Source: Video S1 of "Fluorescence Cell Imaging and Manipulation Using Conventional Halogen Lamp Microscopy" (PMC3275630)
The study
The authors fit excitation and emission filters to an ordinary transmission microscope with a halogen lamp. A filter adapter with a diaphragm lets some unfiltered light pass around the excitation filter, so bright field and fluorescence can be viewed together. They test it on living cells, including oocytes being prepared for nuclear transfer.

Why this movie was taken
It accompanies the microinjection of a labelled antibody into metaphase II oocytes (mouse, according to the matching figure). The antibody recognises histone H3 phosphorylated on serine 10, a mark of M-phase chromosomes, and carries the fluorochrome phycoerythrin. For this dye the paper lists a 480–555 nm excitation filter and a 580 nm barrier filter; the overall red colour probably comes from this filtering. A narrow glass pipette on a piezo-driven micromanipulator delivers a few picolitres. Single panel; antibody concentration, time interval and scale are not given for this movie, and no clock or scale bar is visible.

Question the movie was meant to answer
Where does fluorescence appear in the oocyte after the antibody is injected, and does its distribution change during the film?

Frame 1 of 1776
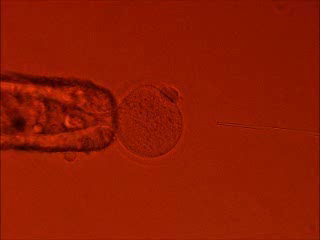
The cell is an egg paused in the middle of its second meiotic division, held by suction against a blunt pipette before anything has been injected. A small polar body, the discarded product of the first division, sits against one side of it under the thin, pale zona pellucida, and the granular cytoplasm shows no germinal vesicle; both fit the stated metaphase II stage.

In mouse eggs generally, high CDK1–cyclin B activity, protected by Emi2's block on the APC/C, maintains this arrest until fertilisation. The chromosomes stay condensed on a spindle under the cortex, usually near the polar body, and Aurora kinases keep histone H3 phosphorylated on serine 10. I cannot make out spindle or chromosomes here, so their position is inferred.

The experiment asks whether an antibody can find that mark in a living egg. It cannot readily cross the plasma membrane, hence the injection, but with no nuclear envelope at this stage, the chromosomes should be open to it once inside. Phycoerythrin makes the conjugate large, so it probably spreads slowly, and unbound antibody could mask bound signal.

For now the injection needle lies clear of the zona, the egg's outline is smooth and intact, and no distinct fluorescence stands out within it, giving the baseline; the overall tint is probably filtered transmitted light.

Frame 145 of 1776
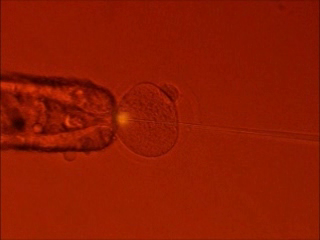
The needle has pushed deep into the egg, and labelled antibody now sits in a compact spot at its tip, close to the holding pipette. The spot marks where the dose was released, not histone binding: the chromosomes, if near the polar body as is usual, lie well away from it.

On the way in, the egg surface first caved inward around the needle, keeping a smooth outline, then largely regained its curve while the shaft stayed across the cell. Mouse egg membrane, backed by cortical actin, is elastic enough to stretch ahead of a needle, so a piezo pulse is normally needed to break it. The rebound fits a breached membrane closing around the shaft, but the break itself is not visible, and antibody held in a deep, unbroken pocket would look similar at this point.

Phycoerythrin's sudden appearance suggests fresh ejection, with little time to spread; the large conjugate and crowded cytoplasm probably slow it too. The cytoplasm shows no obvious leakage.

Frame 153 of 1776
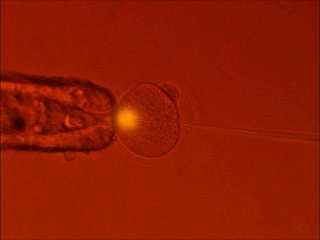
The egg is still receiving antibody. The phycoerythrin signal at the needle tip roughly doubles in width while also growing brighter, and since diffusion of a fixed dose would dim its centre, the needle must be adding more. The expanding pool is probably driven mainly by the injected fluid pushing into the cytoplasm, with diffusion softening its edge.

The pool advances inward from the cortex beside the holding pipette, with no visible signal running back along the shaft or collecting under the zona. That weakens the earlier possibility of an unbroken membrane pocket, which would tend to leak outward, though blur hides any fine boundary. The egg's outline hardly changes, as expected if a few picolitres enter a mouse egg of roughly 200.

No separate signal appears near the polar body, where the chromosomes usually lie, so this is still delivery rather than detectable histone binding.

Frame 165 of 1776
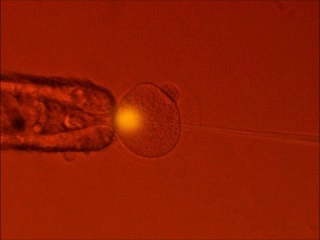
The egg takes up the last large part of its dose at the same site, and delivery is now tapering off. The pool widens by roughly a fifth and its phycoerythrin core brightens, mostly in the first half of the interval; a dose left only to diffuse should lose peak brightness, so the needle is still adding antibody there. The total signal in the egg then climbs much more slowly and the core's peak levels off, so the slower widening reflects slower flow, not only the cube-root growth expected for a roughly spherical pool fed at a steady rate. Camera response near the brightest values and out-of-focus glow may hide a little of the late gain.

The pool stays nearly round, with a soft skirt reaching into the granular cytoplasm. It shows no plume that would reveal strong cytoplasmic streaming, so antibody transport still looks local. The egg's outline and polar body hold their shape, with no visible leakage around the shaft, so the cell is tolerating the added volume. The region beside the polar body shows no distinct signal, so chromosome binding remains undetected.

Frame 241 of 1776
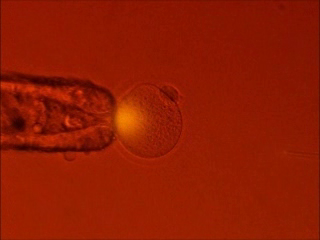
The egg has been left with a fixed dose, and the antibody is now spreading by itself. As the needle pulls out, the phycoerythrin pool briefly tapers along its track, probably because the departing shaft drags cytoplasm or releases a last trace. Once the needle is clear, the core steadily dims while its skirt widens into the granular cytoplasm, as expected for diffusion without resupply. Bleaching or a small focus shift may add to the dimming and blur.

The signal stays inside the egg, with no visible leak at the entry site or under the zona. This argues strongly against the unbroken pocket, which should have emptied outward as it relaxed. The egg also keeps a smooth, full outline, so its membrane has probably resealed; in other wounded cells, calcium entry drives this through vesicle fusion and cortical actin.

The far half of the egg, including the region beside the polar body, still shows no distinct signal, so histone binding remains undetected.

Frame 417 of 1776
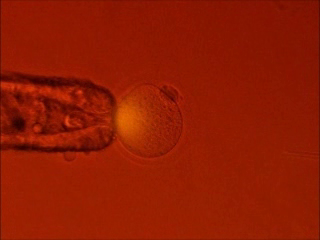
The antibody continues to diffuse away from its release site, flattening the gradient across the egg. The phycoerythrin core dims gradually while cytoplasm toward the egg's middle brightens. Bleaching alone could not produce that gain, so the conjugate is being redistributed, even if bleaching contributes to the dimming.

The front stays smooth and broad, without a plume or swirl, which favours diffusion over strong streaming. The signal remains highest against the cortex beside the holding pipette, as expected if the plasma membrane confines the antibody and lets it spread only inward. Phycoerythrin plus an antibody is probably near 400 kDa, so crowded organelles should hinder it, and because diffusion time rises with distance squared, the far side should fill slowly.

The smooth outline and lack of signal under the zona further support resealing. No discrete spot appears near the polar body, but little antibody has visibly reached there, so this does not yet test histone binding.

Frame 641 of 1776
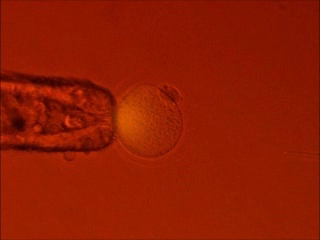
The antibody keeps spreading down its own gradient, now more slowly, and its leading edge has moved past the egg's middle. The phycoerythrin core beside the holding pipette dims further while cytoplasm along both flanks and toward the centre brightens, so the antibody is still being redistributed. As the gradient flattens, the diffusive flux falls, which probably explains why each successive change is smaller. The far cortex still lags, so mixing is incomplete.

The polar body stays dark. That fits a cell already separated from the egg, though little antibody has yet reached its side, so this is not a strong test.

A faint curved edge encloses a smoother strip of cytoplasm beneath the polar body, as it did before injection, so it is probably the contact between the two cells seen obliquely. No spot stands out to the eye. Under the cortex a short way round from the polar body, however, the signal is becoming very slightly higher than its immediate surroundings, barely above the granularity. That could be the first antibody held on chromosomes, but at this strength it is only a hint. The egg keeps its full outline, with no visible leakage.

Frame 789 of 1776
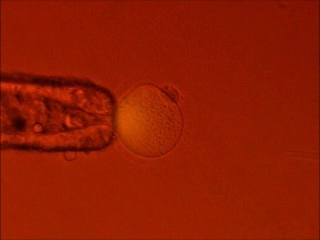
The antibody is still evening out across the egg, but only slightly over this interval. The phycoerythrin core beside the holding pipette softens a little more, and weak signal now reaches well into the far half, while the far cortex remains dimmest. This continued slow flattening fits diffusion of a bulky conjugate down a shrinking gradient.

The slight local rise beneath the cortex, a short way round from the polar body, has grown by about half. It is now the clearest small peak away from the release site, although still hard to see by eye in a single frame. Cytoplasm at a matching depth on the opposite flank shows no such peak. Something at that site may be starting to hold antibody, and phosphorylated histone H3 on the metaphase plate is the obvious candidate, but an organelle-poor pocket with more free antibody would look similar this early.

The focal plane shifts late in the interval, so small differences in sharpness are not safe evidence of transport. The polar body still rests on a straight contact face, as it did before injection, so the egg has not changed shape there.

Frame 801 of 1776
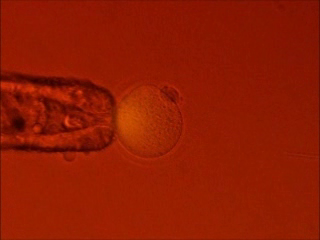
The egg's antibody distribution does not visibly change over this short interval. The phycoerythrin signal is still highest beside the holding pipette and falls smoothly toward the far cortex, as expected for a bulky conjugate whose remaining gradient relaxes slowly.

What changes is the optical section through the cell, because the focus keeps moving. The straight contact face with the polar body stays in view, while the curved edge bulging into the egg beneath it becomes fainter. That curved edge is therefore probably the polar body pressing into the egg at another depth, not the border of an internal structure.

The zona stands out as a separate ring around much of the egg, and the gap beneath it shows no distinct signal, further evidence that the membrane is holding the antibody in. The slight local rise beneath the cortex, a short way round from the polar body, is a little weaker at this level, as a small source would be when slightly defocused. It remains too faint to assign to chromosomes.

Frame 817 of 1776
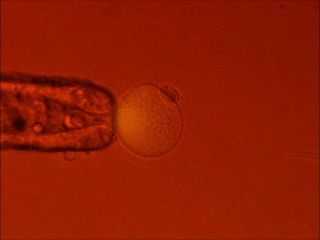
The egg shows no clear change in its broad antibody distribution over this short interval. The phycoerythrin signal still falls smoothly from the cortex beside the holding pipette toward the far side, so the remaining gradient is relaxing too slowly to register here.

Refocusing sharpens the curved edge beneath the polar body again, beside the straight contact face that never left view. Both lie where they did before injection, which supports a lasting contact between the two cells rather than a change in egg shape. The smoother strip that the edge encloses gains no signal of its own compared with the cytoplasm around it, which argues against it being the chromosomes.

The slight local rise beneath the cortex, further round from the polar body, recovers as focus returns, and stays at the same place. A small fixed source would behave this way, whereas the broad pool hardly responds. It is still faint enough to be missed in a single frame, so antibody binding to the metaphase plate is a possibility here rather than a finding.

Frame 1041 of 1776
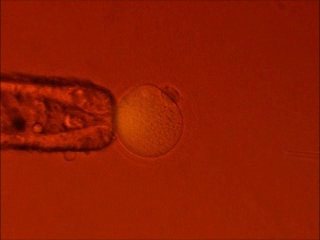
The egg's antibody is beginning to collect at one place away from the release site. A small, faint phycoerythrin patch now stands out beneath the cortex, a short way round from the polar body, with a local excess more than half as large again as at the start of the interval. The cytoplasm on either side of it hardly changes, so the site is gaining antibody that its surroundings are not. Simple diffusion would smooth such a peak away. Binding to phosphorylated histone H3 on the metaphase plate is the likeliest explanation, though an organelle-poor region holding more free antibody could still look like this.

The broad pool keeps relaxing slowly. The core beside the holding pipette weakens and its inner border becomes less distinct. The summed signal over the egg does not fall, so bleaching is a poor explanation and redistribution the better one. The gradient has not disappeared, so the cytoplasm is not yet well mixed.

The polar body remains dark and the space under the zona shows no distinct signal, consistent with antibody staying within a resealed egg.

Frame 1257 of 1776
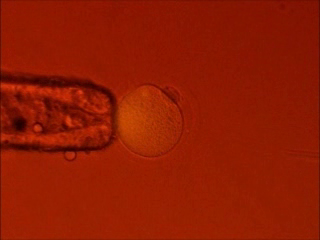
The antibody is probably still collecting on the egg's chromosomes. The small phycoerythrin patch beneath the cortex, a short way round from the polar body, grows stronger by roughly a third in the same place, while the cytoplasm next to it changes little. Diffusion from the release site alone should give a smooth slope, so a growing local peak away from that site suggests something is retaining the conjugate. Phosphorylated histone H3 on the metaphase plate is the likeliest candidate, and in mouse eggs the polar body often drifts off the spindle axis.

The patch is still weak. An organelle-poor region holding more free antibody could look similar, but it should fill in step with its neighbours, and they have nearly stopped gaining. Focus shifts only at the end of the interval, well after the patch became visible, so it is not what created it.

Meanwhile the core beside the holding pipette fades and the gradient flattens further, with no visible leakage.

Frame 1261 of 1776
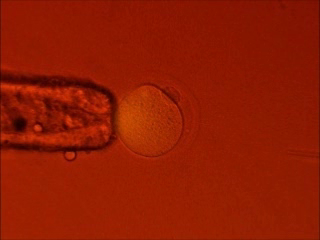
The egg shows no real change in antibody distribution over these few frames. The broad phycoerythrin gradient, highest beside the holding pipette, survives a shift in focal plane, as expected for antibody filling a large volume of cytoplasm.

The cortical patch blurs but does not disappear. Its local peak weakens by roughly a tenth and spreads slightly at this level, and against the more strongly textured cytoplasm it is harder to pick out by eye. Antibody would not leave a binding site so abruptly, so focus is the best explanation. A metaphase plate is only several micrometres across, so signal held there should soften when defocused, whereas a diffuse pool should hardly respond. That makes a small, local source likely, although an organelle-poor pocket could soften in the same way. Because the peak stays in place while the cortex and zona change their appearance, an optical effect of the cortical edge alone is unlikely.

The egg keeps its outline and its contact with the polar body, with no distinct signal under the zona.

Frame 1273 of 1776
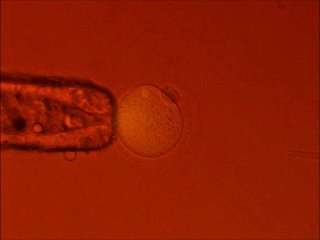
The egg's small cortical patch of phycoerythrin signal sharpens as the focal plane moves back, in the same place as before: beneath the cortex, a short way round from the polar body. The slight weakening caused by defocus is recovered, while the broad gradient from the holding pipette side stays much the same. A fixed local source should behave like this, which supports antibody held on the metaphase plate, with phosphorylated histone H3 the presumed target.

The evidence remains indirect. An organelle-poor spindle region filled with free antibody would also sit at a fixed place and soften and sharpen with focus. The recovery reflects optical depth rather than new binding over so few frames. The egg otherwise shows no visible change, with its outline full and the polar body still attached and without distinct signal.

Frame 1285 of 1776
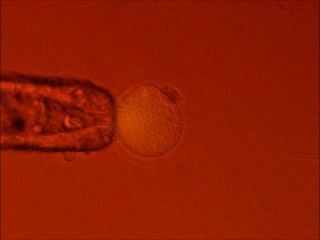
The egg's antibody distribution does not visibly change over these few frames: the phycoerythrin signal still slopes from the cortex beside the holding pipette toward the far side, which is too slow a relaxation to register here. The small cortical patch stays in place, a short way round from the polar body, and keeps its strength as the focal plane moves on. That supports a fixed local source with some depth, as a metaphase plate on its spindle would have, but an organelle-poor pocket of free antibody would respond to focus in the same way, so histone binding remains probable rather than shown.

At this level the polar body's outline and granular contents are clearer, still without distinct phycoerythrin signal. The curved edge beneath it is again in view and the strip it encloses has gained no signal peak of its own, which fits a contact face between the two cells seen obliquely rather than the spindle.

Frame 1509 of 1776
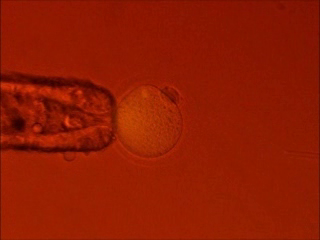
The egg's chromosomes are now probably accumulating antibody. The cortical patch of phycoerythrin signal gradually becomes brighter and better defined in the same place, while the pool beside the holding pipette keeps fading and the gradient across the cytoplasm flattens. Diffusion should erase a local peak, so its growth favours retention, most likely on phosphorylated histone H3. The polar body looks similarly focused at both ends of the interval, so refocusing is a less likely explanation than before.

The patch is about a tenth of the egg's width and appears slightly elongated, pointing inward from the cortex. In mouse metaphase II eggs the spindle usually lies parallel to the cortex, so a plate seen edge-on would have this orientation. An organelle-poor spindle region filling with free antibody could still contribute, and no separate chromosomes are resolved.

The egg keeps its outline without visible leakage, and the polar body shows no comparable signal, as expected if antibody cannot cross into it.

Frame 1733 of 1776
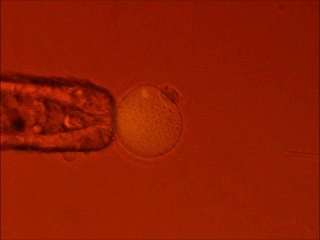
The egg's chromosomes are probably still gathering antibody. The cortical patch of phycoerythrin signal strengthens by about a quarter in the same place, while the cytoplasm next to it stays nearly constant and the side by the holding pipette fades slightly. Free antibody spreading down its gradient should not sharpen a local peak, so retention on phosphorylated histone H3 remains the best explanation. Slow growth would fit binding limited by how fast this bulky conjugate arrives, and the surrounding unbound pool still lowers contrast.

The gain accumulates across the whole interval rather than at one refocusing step, so optics are unlikely to account for most of it. The patch keeps its elongated outline, about one and a half times as long as wide, with the long axis pointing inward from the cortex. That is the orientation expected of a metaphase plate seen edge-on, because the spindle in mouse metaphase II eggs lies parallel to the cortex (PMC8448345). Free antibody in an organelle-poor spindle region is less likely now that the neighbouring cytoplasm has levelled off, but is not excluded.

The egg stays intact, and the polar body shows no comparable signal.

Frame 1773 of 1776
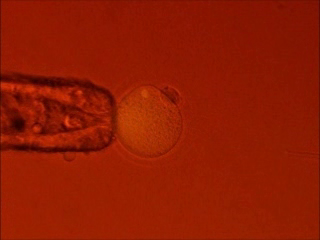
The egg ends the film with phycoerythrin signal in two places: a broad cytoplasmic pool, still strongest beside the holding pipette, and the small patch beneath the cortex near the polar body, which is now about as bright as the strongest part of that pool. Over these last frames the patch does not measurably change in strength, size or shape, too short an interval to show more binding at its earlier slow pace.

It is still longer than wide, roughly 6 by 9 µm if this is a typical mouse egg of about 80 µm, with the long axis pointing inward from the cortex, a plausible size and orientation for a metaphase plate seen nearly edge-on. Its slow growth away from the release site, while neighbouring cytoplasm stayed level, favours antibody held on phosphorylated histone H3. A refractile inclusion is unlikely, because nothing stood out at that place before injection. A spindle region rich in free antibody is harder to exclude, and a DNA stain or a control antibody would be needed to decide.

The remaining gradient shows that mixing is incomplete, while the intact outline and lack of visible leakage show that the egg has tolerated injection so far.

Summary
The egg is arrested at metaphase II, where its chromosomes normally stay condensed without a nuclear envelope and carry phosphorylated histone H3, so antibody delivered through the membrane should be able to reach them. Before injection (frame 1) it shows no distinct fluorescence. By frame 145 the needle is deep inside, and phycoerythrin-labelled antibody sits at its tip; the pool grows quickly at first and delivery tapers off around frame 165. By frame 241 the needle is out and the egg keeps its smooth outline without visible leakage, so its membrane has probably resealed.

The antibody then spreads as a smooth front, past the middle by frame 641 and weakly into the far half by frame 789, as expected for slow diffusion of a large conjugate. A slight local excess begins beneath the cortex near the polar body around frames 641–789, is visible as a faint patch by frame 1041, and strengthens steadily in the same place to the end. Refocusing near frames 801 and 1261 softens it only slightly. It is probably antibody held on the chromosomes. A shallow gradient remains at the end.

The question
The movie answers this largely. Fluorescence first appears at the needle tip, deep in the egg beside the holding pipette (frames 145–165). Its distribution clearly changes: the pool spreads and its gradient flattens (frames 241, 641, 1041, 1509), while a small separate patch builds up away from the release site (faintly from about frame 641, visible from 1041, strongest at 1733–1773). The cytoplasm next to the patch levels off while the patch keeps growing, which neither diffusion nor passive filling readily explains, so binding to phosphorylated histone H3 is the likeliest cause. In the paper's other movie, eggs carry a similar compact bright spot under the cortex, and it leaves in the small bud removed from the egg. That fits chromosomes, although the label in that movie is not stated here. The target itself is not shown in this film, because no individual chromosomes are resolved and there is no DNA stain or control antibody. Without a time interval, no rates can be given.

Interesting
1. The antibody gradient lasts to the final frame, with no plume or swirl. This could reflect a bulky conjugate in crowded cytoplasm with little effective mixing; actin-driven streaming is known in mouse metaphase II eggs (PMC8448345). I am confident of the gradient, less so of its cause. Timed imaging of injected dextrans of different sizes, with and without actin or Arp2/3 inhibitors, would test it.

2. The patch lies roughly 45° round the cortex from the polar body in this plane. If it marks chromosomes, the spindle and polar body no longer line up, which matters when the polar body guides enucleation. I am fairly sure. DNA and tubulin stains in many eggs would measure the offset.

3. The patch stays about one and a half times as long as wide, with its long axis pointing inward from the cortex. A metaphase plate seen edge-on would look like this, because the spindle lies parallel to the cortex in these eggs (PMC8448345). Free antibody in an organelle-poor spindle region is a weaker alternative. I am moderately sure. Z-stacks with a DNA marker, plus injected non-specific phycoerythrin-labelled IgG, would separate them.

